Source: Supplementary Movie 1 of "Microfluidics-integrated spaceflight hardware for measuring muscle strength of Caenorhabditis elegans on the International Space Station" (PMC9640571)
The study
The authors redesign a micropillar device that measures worm muscle strength, and build fluid-handling hardware so that astronauts can use it with mixed-age liquid cultures.

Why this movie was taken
It shows one of the device's chambers while worm suspension and then culture medium are pumped through. The worms are wild-type C. elegans (N2 in the Methods), from a mixed culture of adults, larvae and eggs. The image is unstained, greyscale transmitted light. The round chamber (3 mm wide) holds a square lattice of deformable pillars (about 40 µm wide, 40 µm gaps). A tapered neck (about 2.2 mm long, minimum width about 25 µm) joins it, at lower right, to the flow channel along the bottom; sieve channels (about 20 µm) leave at the top. Gravid adults are about 1 mm long and 45 µm wide. The pump flow rate is printed on the frames. Scale bar 1000 µm. No clock is shown, the frame interval is not stated, and many frames are repeats.

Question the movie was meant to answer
How do worms of different sizes behave at the neck, chamber and sieve channels under the flow rates used?

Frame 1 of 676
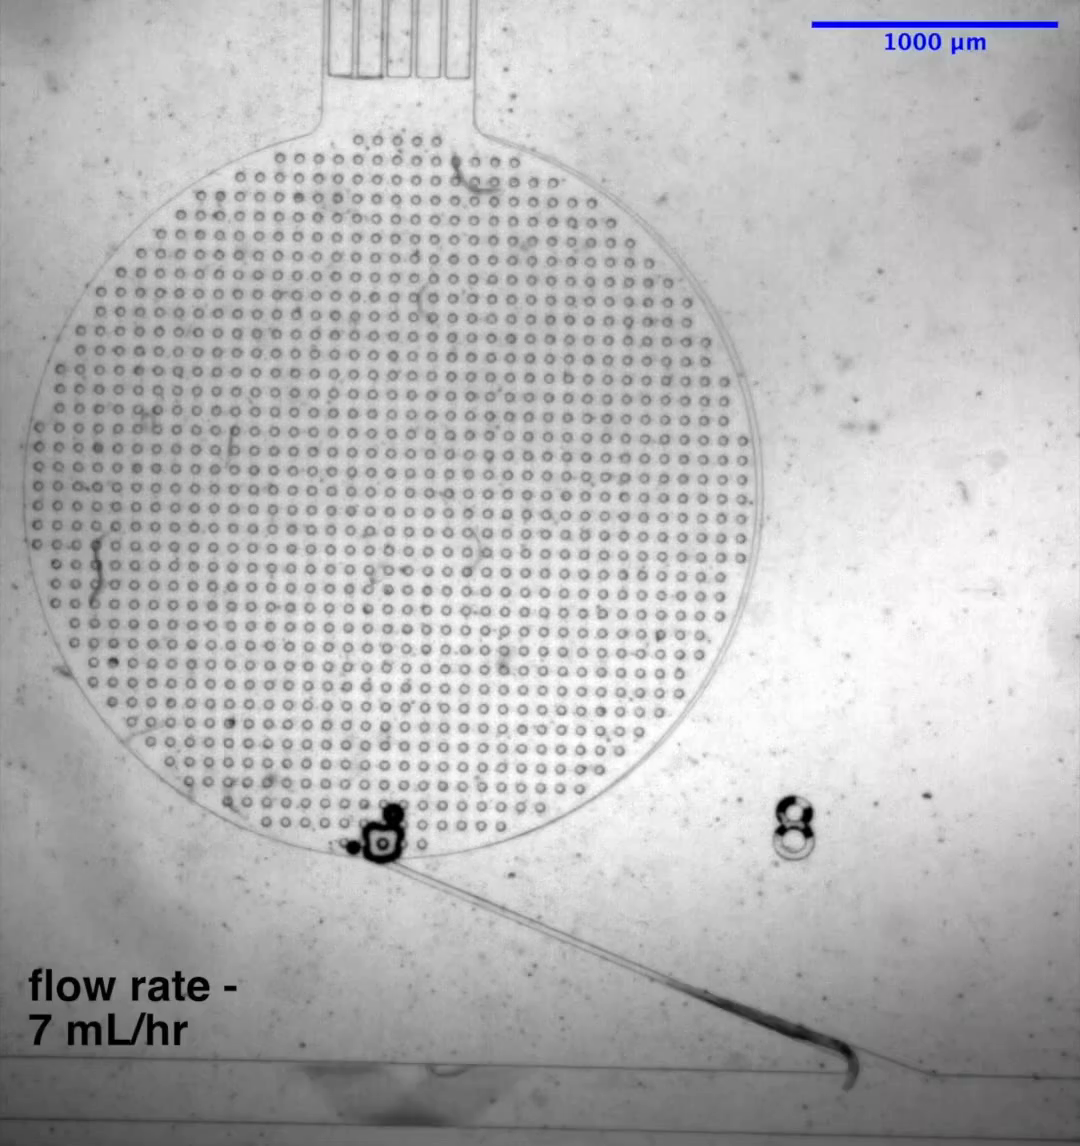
The system is a mixed-age *C. elegans* population being sorted by body width before its muscle strength is measured. A worm is a fluid-filled, pressurised tube in an elastic cuticle; four longitudinal bands of body-wall muscle pull against that pressure to bend it. In the pillar lattice, a crawling adult pushes pillars aside, and their deflection reports muscle force. That requires a gravid adult, about 45 µm wide, to squeeze through a neck narrowing to about 25 µm and then stay inside, while the young wash out through the 20 µm sieves. In a related chip, slightly wider sieves (25–30 µm) passed eggs and L1–L2 larvae but held adults (PMC7530743). The experiment asks whether flow can compress adults through the neck and clear the young.

At 7 mL/hr, one large worm, probably an adult, is already wedged in the neck. Roughly 0.8 mm of its body is visible, held straight by the walls, while its trailing end hooks into the flow channel. Its soft body has conformed to the taper, but the narrower stretch ahead should resist it. I can't tell head from tail, or whether it is moving. The chamber holds no obvious adult, but about ten slender worms up to about 0.3 mm long, larval in size, consistent with easy passage by small animals. Another thin body, probably a larva, already lies crosswise over two sieve mouths. Air bubbles cling to pillars at the neck's inner mouth and could locally disturb flow.

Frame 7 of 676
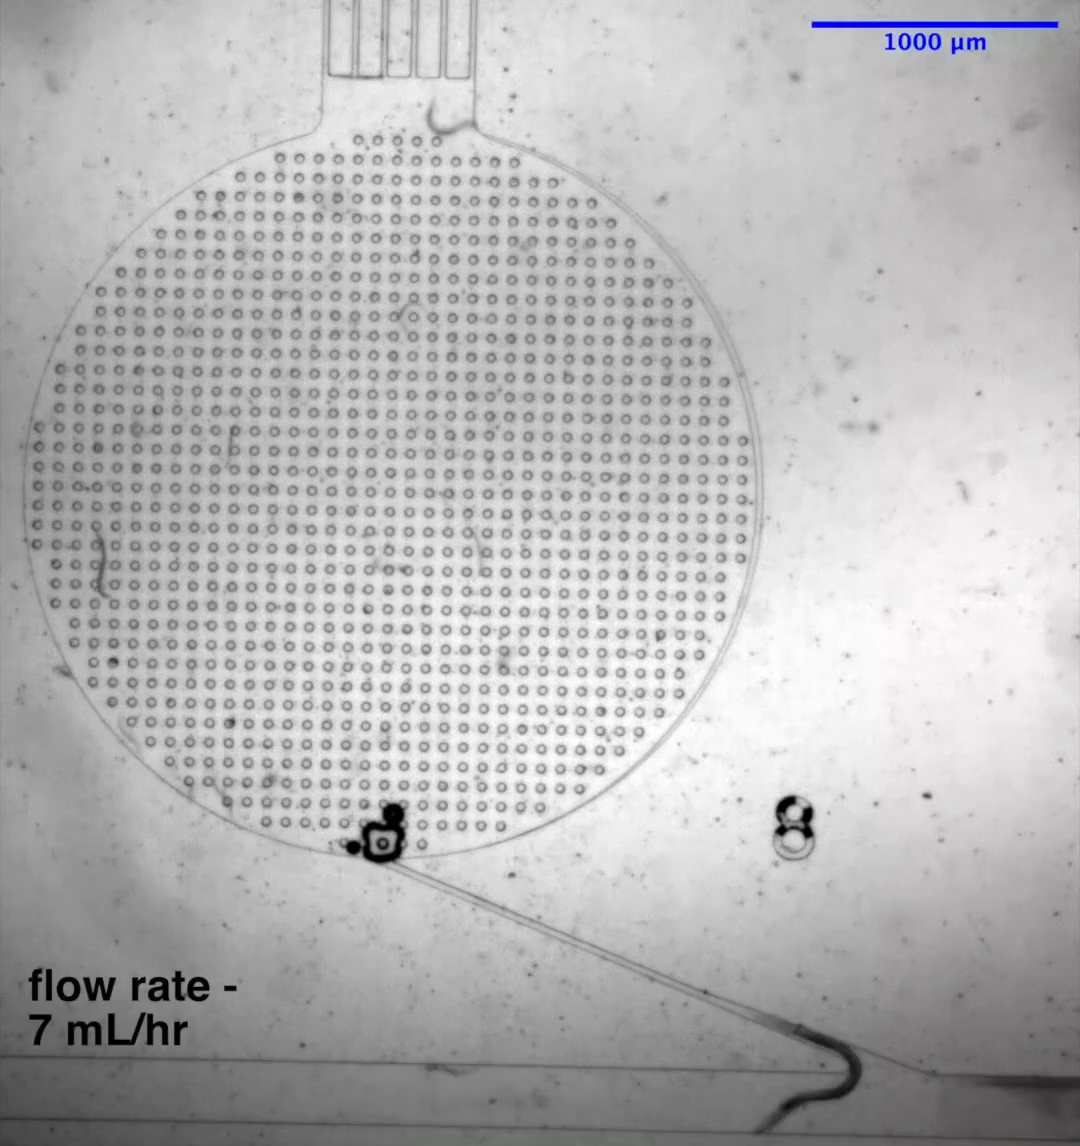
The large worm, probably an adult, is losing its hold in the neck. At a steady 7 mL/hr it slides back by about 0.4 mm in two steps of similar size, until only about 0.45 mm remains inside and the rest bends into the flow channel. The freed body takes up a deep curve, so the worm has not gone permanently straight. The narrow neck probably resists its pressurised body more than this flow can overcome. Active backward locomotion could also explain the retreat, as could channel flow dragging on the exposed body, and these frames can't separate them.

Inside the chamber, a small worm leaves the pillar edge and reaches the space before the sieve channels, curled and not yet through. Others change posture but stay nearly in place, so they are alive and not strongly swept, probably because the worm in the neck still restricts flow. Another dark, elongated body, probably a second large worm, appears in the flow channel beside the neck entrance.

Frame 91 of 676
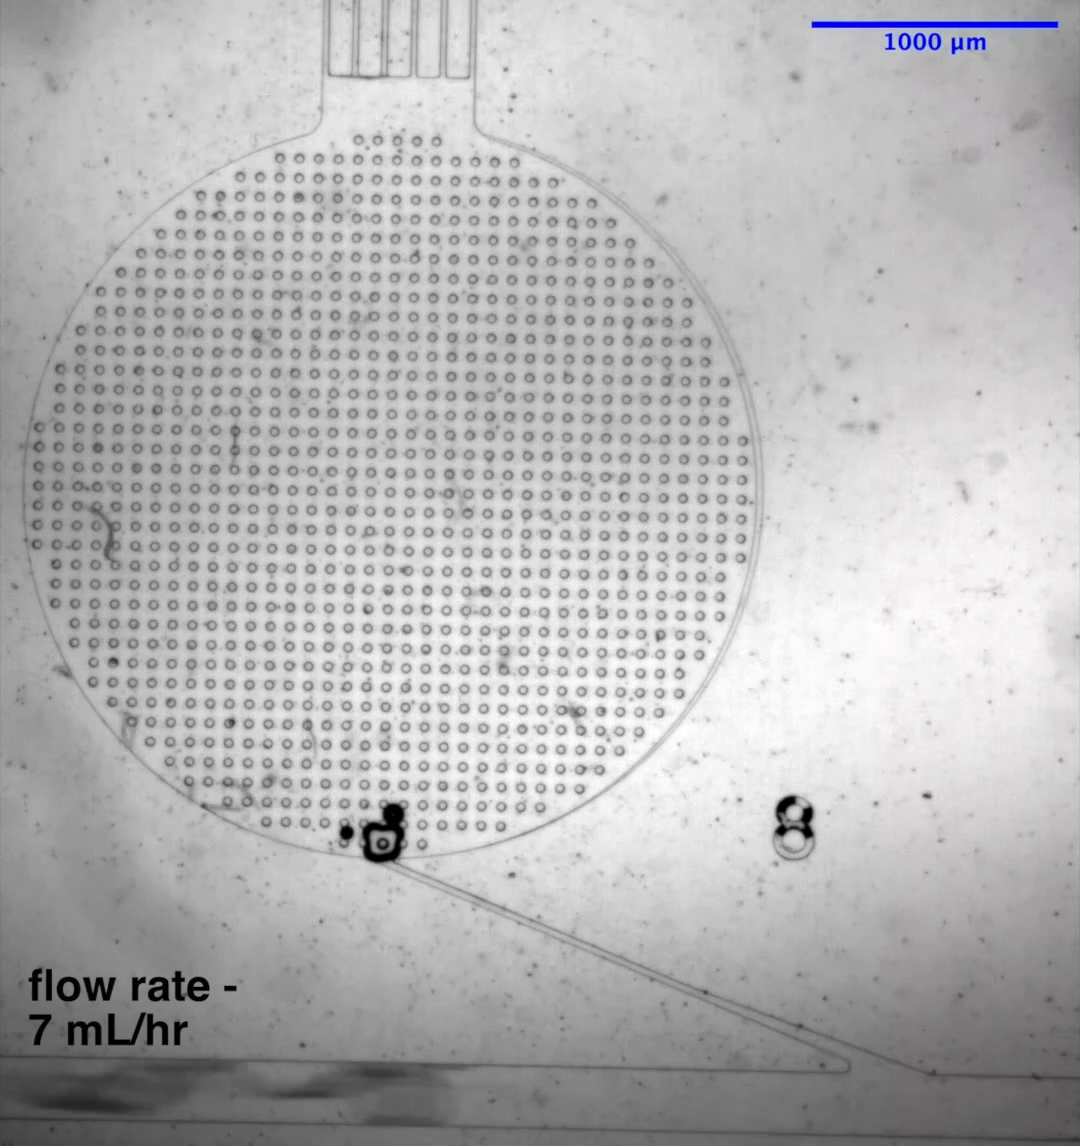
The system is sorting by size: small worms enter and leave the chamber while large ones fail to load at 7 mL/hr. The first large worm has left the neck mouth. A second large worm, or the same one returning, later gets about 0.45 mm into the neck with the rest of its body bent across the channel, then is gone too. Channel flow probably drags these exposed bodies away before pressure across the neck can squeeze them in. Large bodies now pass as motion-smeared streaks, so that flow is fast.

With the neck clear, a thin body shows briefly as a straight streak inside the neck, and several slender larva-sized worms appear near its inner mouth, having probably come through this way. At the other end, a small worm stays folded over the dividers between sieve channels, straightening, looping and shifting across several openings. A smaller worm drifts in from the lattice and joins it. Both then appear lengthwise inside separate sieve channels and are gone in the next image, so larvae do exit at this flow once one end leads into a channel.

The worm near the chamber wall keeps bending yet stays put, weakening my earlier idea that the plug alone sheltered it; slow flow among the pillars or its own swimming could hold it there.

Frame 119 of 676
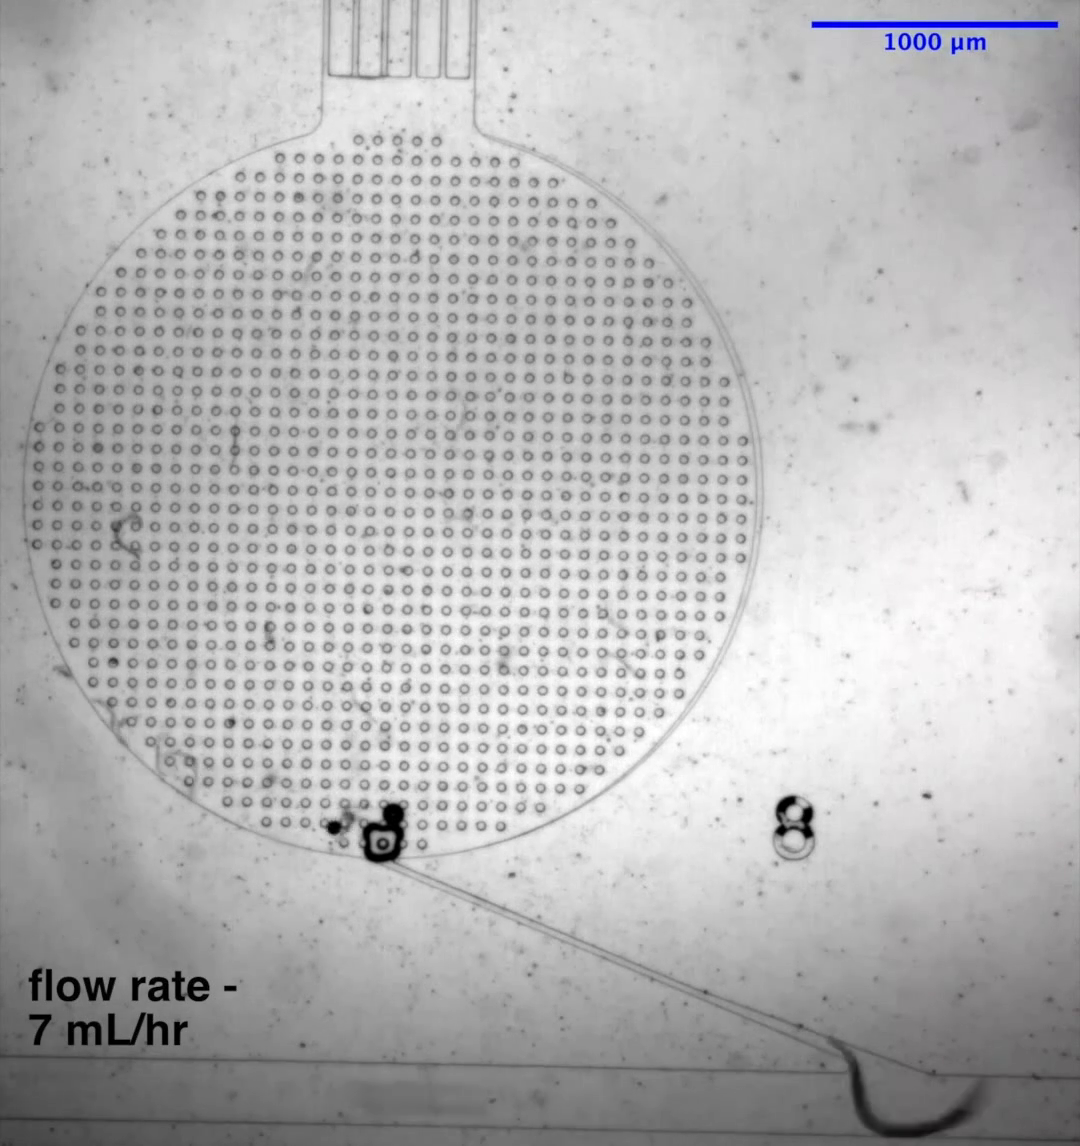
An adult-sized worm is again caught at the neck entrance at 7 mL/hr, while larva-sized animals keep passing into the chamber. The large animal shows about 1 mm of body, strongly bent across the flow channel, with only a short end in the neck. It therefore meets channel drag along nearly its whole length, while pressure across the neck can act on little more than the tip. Whether it will load is undecided.

Small worms brush the channel wall and one reaches the neck entrance; soon afterward, new slender worms appear beside the bubbles at the inner mouth, probably having come through. Two earlier arrivals move about 0.4–0.5 mm inward, toward the sieve side, changing posture as they go. Another mid-lattice worm travels roughly 0.6 mm to the last pillars before the sieves and then disappears, probably out. This fits slow flow through the open neck and lattice, aided by swimming.

The wall worm instead straightens, then curls into a C, and another stays coiling at the pillar edge. Both stay largely in place, so muscle activity, or gripping between pillars, probably helps small worms resist washout.

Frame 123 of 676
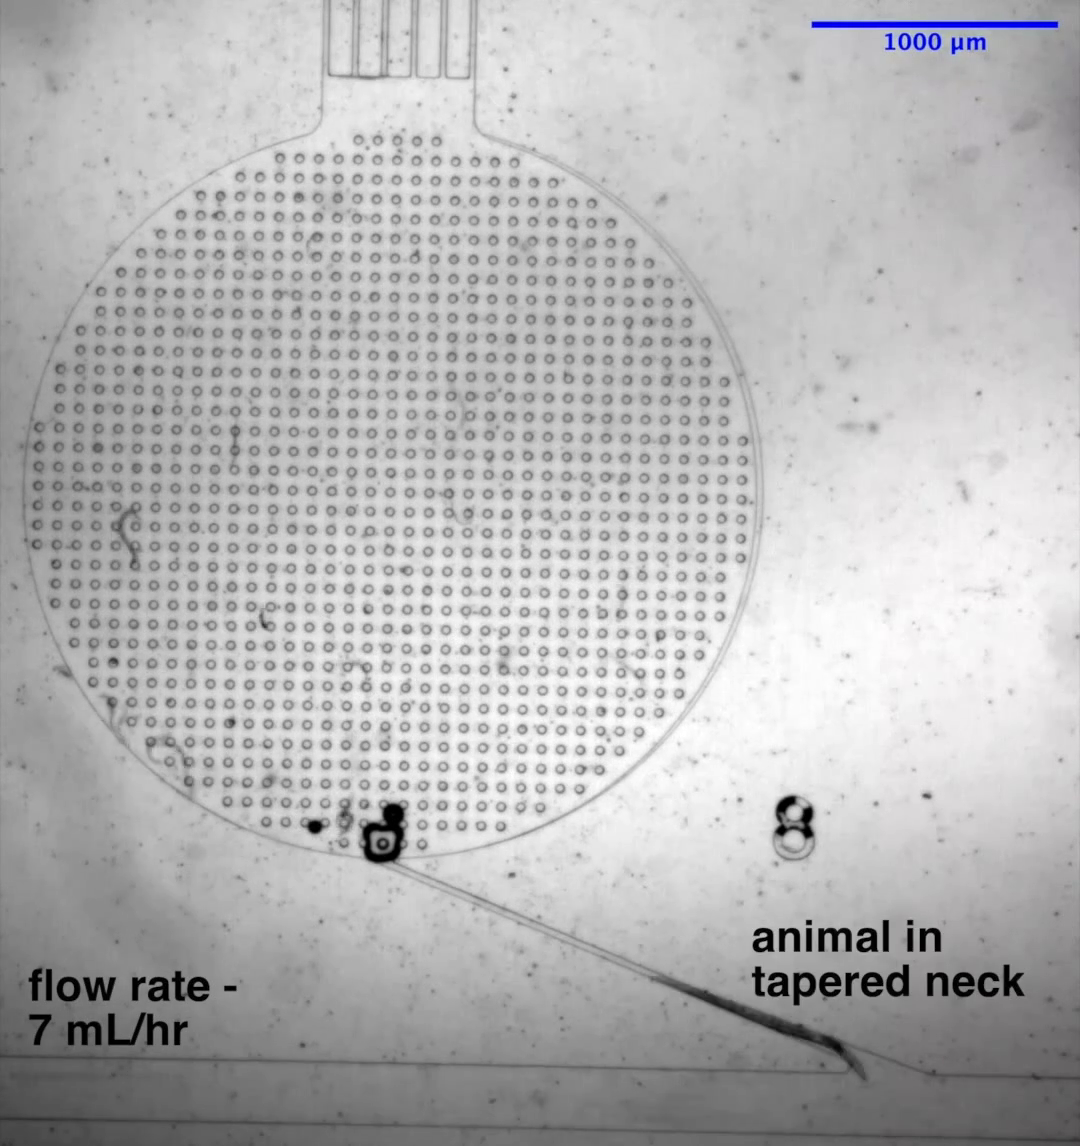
The adult-sized worm, almost certainly the one hooked at the entrance, has now drawn most of its body into the neck at an unchanged 7 mL/hr. About 0.75 mm lies straight against the walls, leaving a short end of perhaps 0.2 mm bent into the flow channel. The balance of forces has probably flipped: as the body fills the neck it acts like a leaky piston, so pressure pushes it inward while less of it is exposed to channel drag. Crawling against the walls could also contribute. My earlier suggestion that channel drag removes adults before they can be squeezed in was therefore too general. Still, this worm is only about as deep as the first one was before it slid back, and the narrower stretch lies ahead.

In the chamber, the wall worm opens its coil into a longer C and other small worms change posture with little net travel, so they remain active and are not being washed out.

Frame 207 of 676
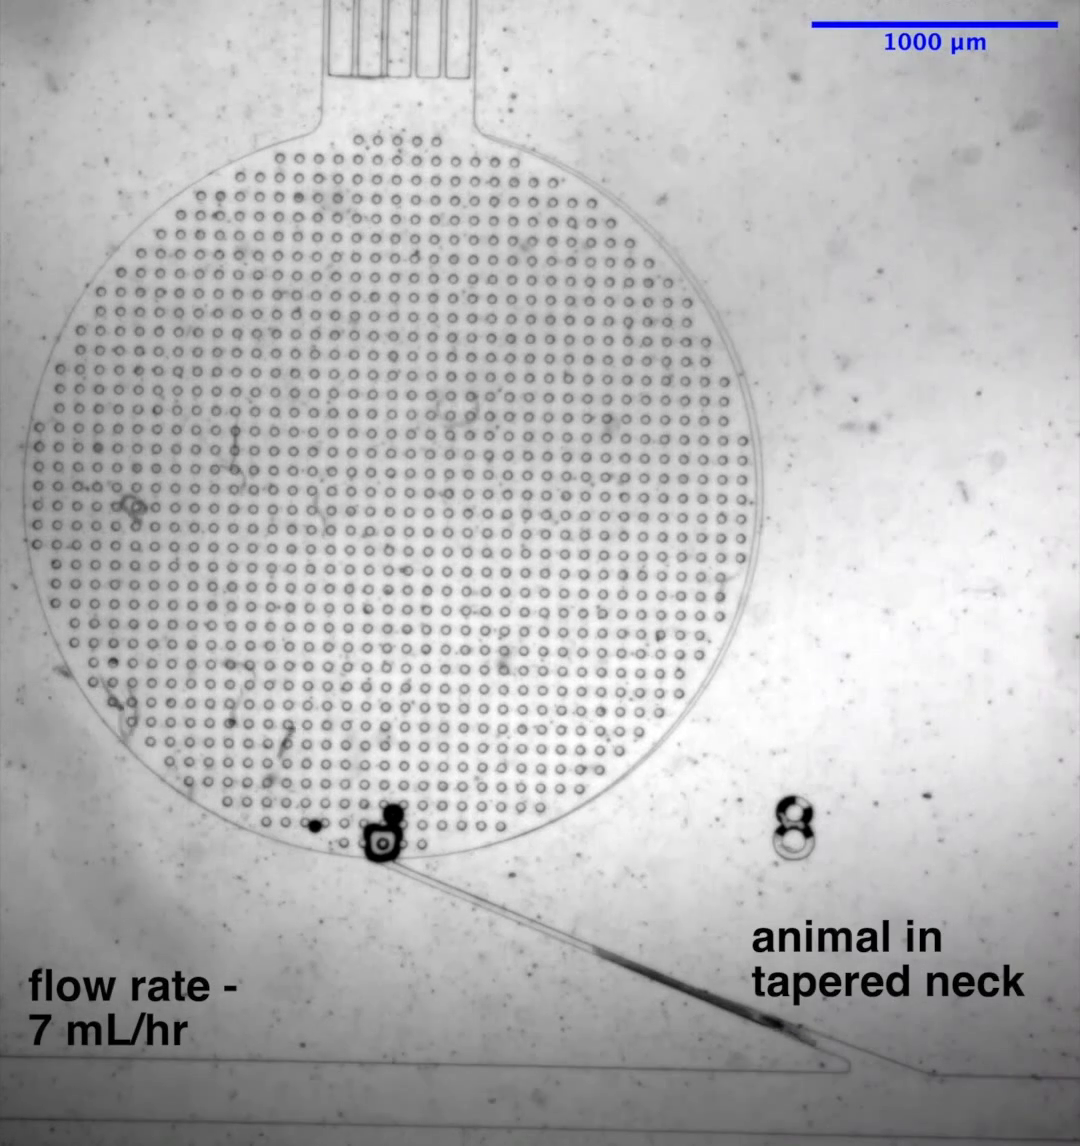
The adult-sized worm is now loaded wholly into the neck at an unchanged 7 mL/hr, the first seen to get this far. Its thin trailing end leaves the flow channel early in the interval, so channel drag can no longer pull it out. The whole body, about 1 mm long and straight, then creeps inward without slipping back. The leading end advances nearly 0.3 mm in all, much more slowly than the initial entry. The tightening taper probably squeezes the pressurised body, raising wall friction until pressure across the worm only just exceeds it; crawling could add force. Roughly half the neck, including narrower stretches, remains.

Small worms keep moving despite this plug, but their average drift toward the sieves falls to about a third of its rate with the neck open. One beside the bubbles coils, straightens and travels about 0.4 mm inward. Another reaches the sieves and presses against the openings, sharing them with the worm that still lies crosswise there. It then appears lengthwise inside one channel and is gone in the next image, so an exit is possible even now. Leakage past the adult, swimming, or both could drive this. The wall worm straightens, then coils again in place.

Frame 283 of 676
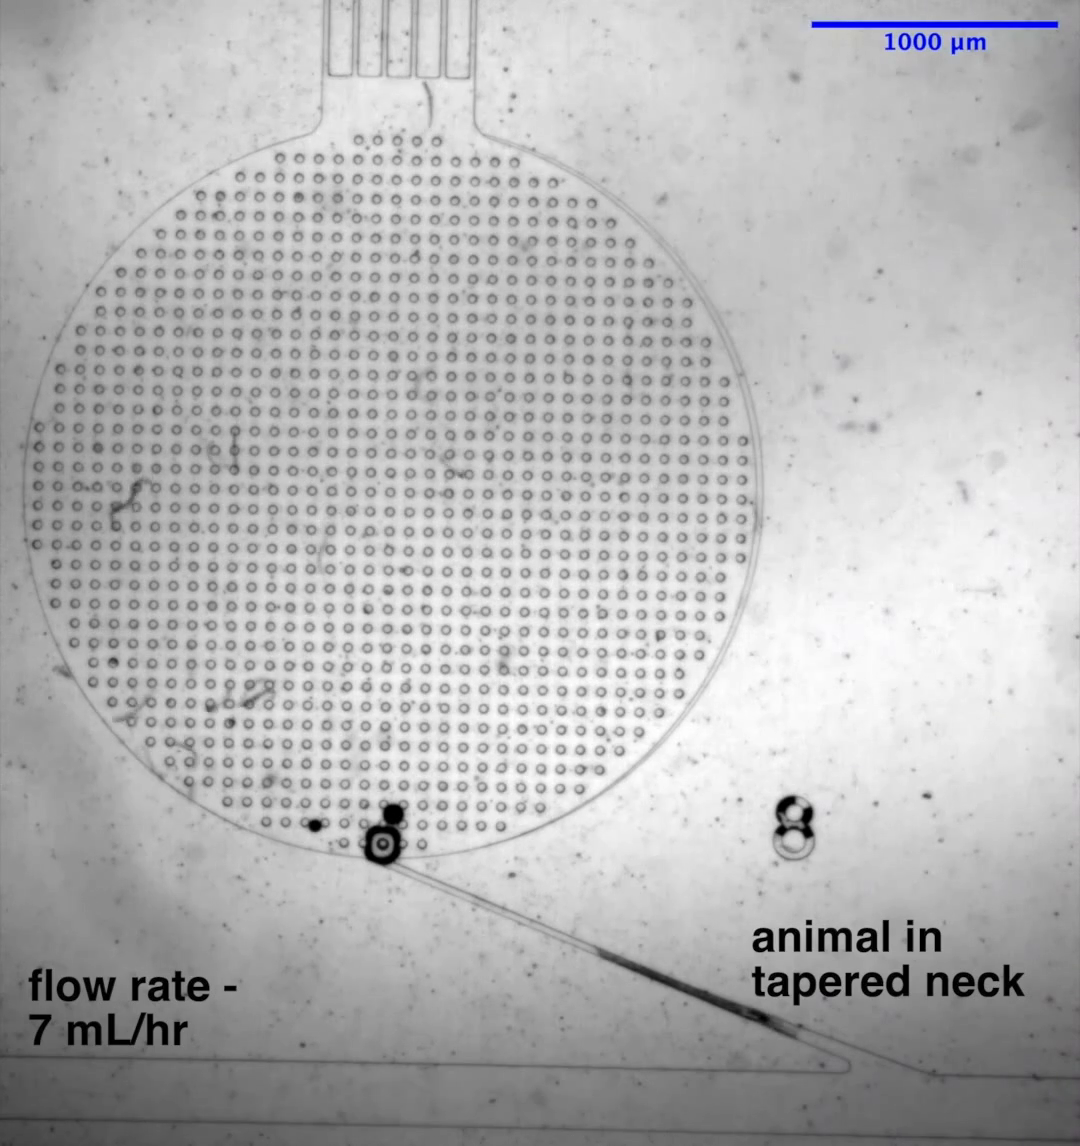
The adult has stalled in the neck: forces along its body are now nearly balanced at 7 mL/hr. Its leading end has advanced almost nowhere, whereas its trailing end has shifted inward by about 0.09 mm and a dark patch in its rear body by about 0.05 mm. The body has therefore probably shortened slightly, perhaps because pressure from behind packs it into the taper or because its muscles contract; I can't separate these. It doesn't slip back, although fast smears still cross the flow channel, so the pump is running. Wall friction in the narrowing neck probably now matches the push, and loading may need more pressure.

Small worms remain active behind this plug. The one that has lain crosswise over two sieve mouths peels off at one end and pivots lengthwise. Its leading end dips a short way into a channel, then backs out, and it finishes wholly in the chamber. That supports alignment being needed for exit, but shows it isn't sufficient; weak flow together with swimming away probably holds it back. The wall worm stays coiled, then opens into an S without travelling far, while another moves about 0.2 mm inward early on and then mostly bends in place.

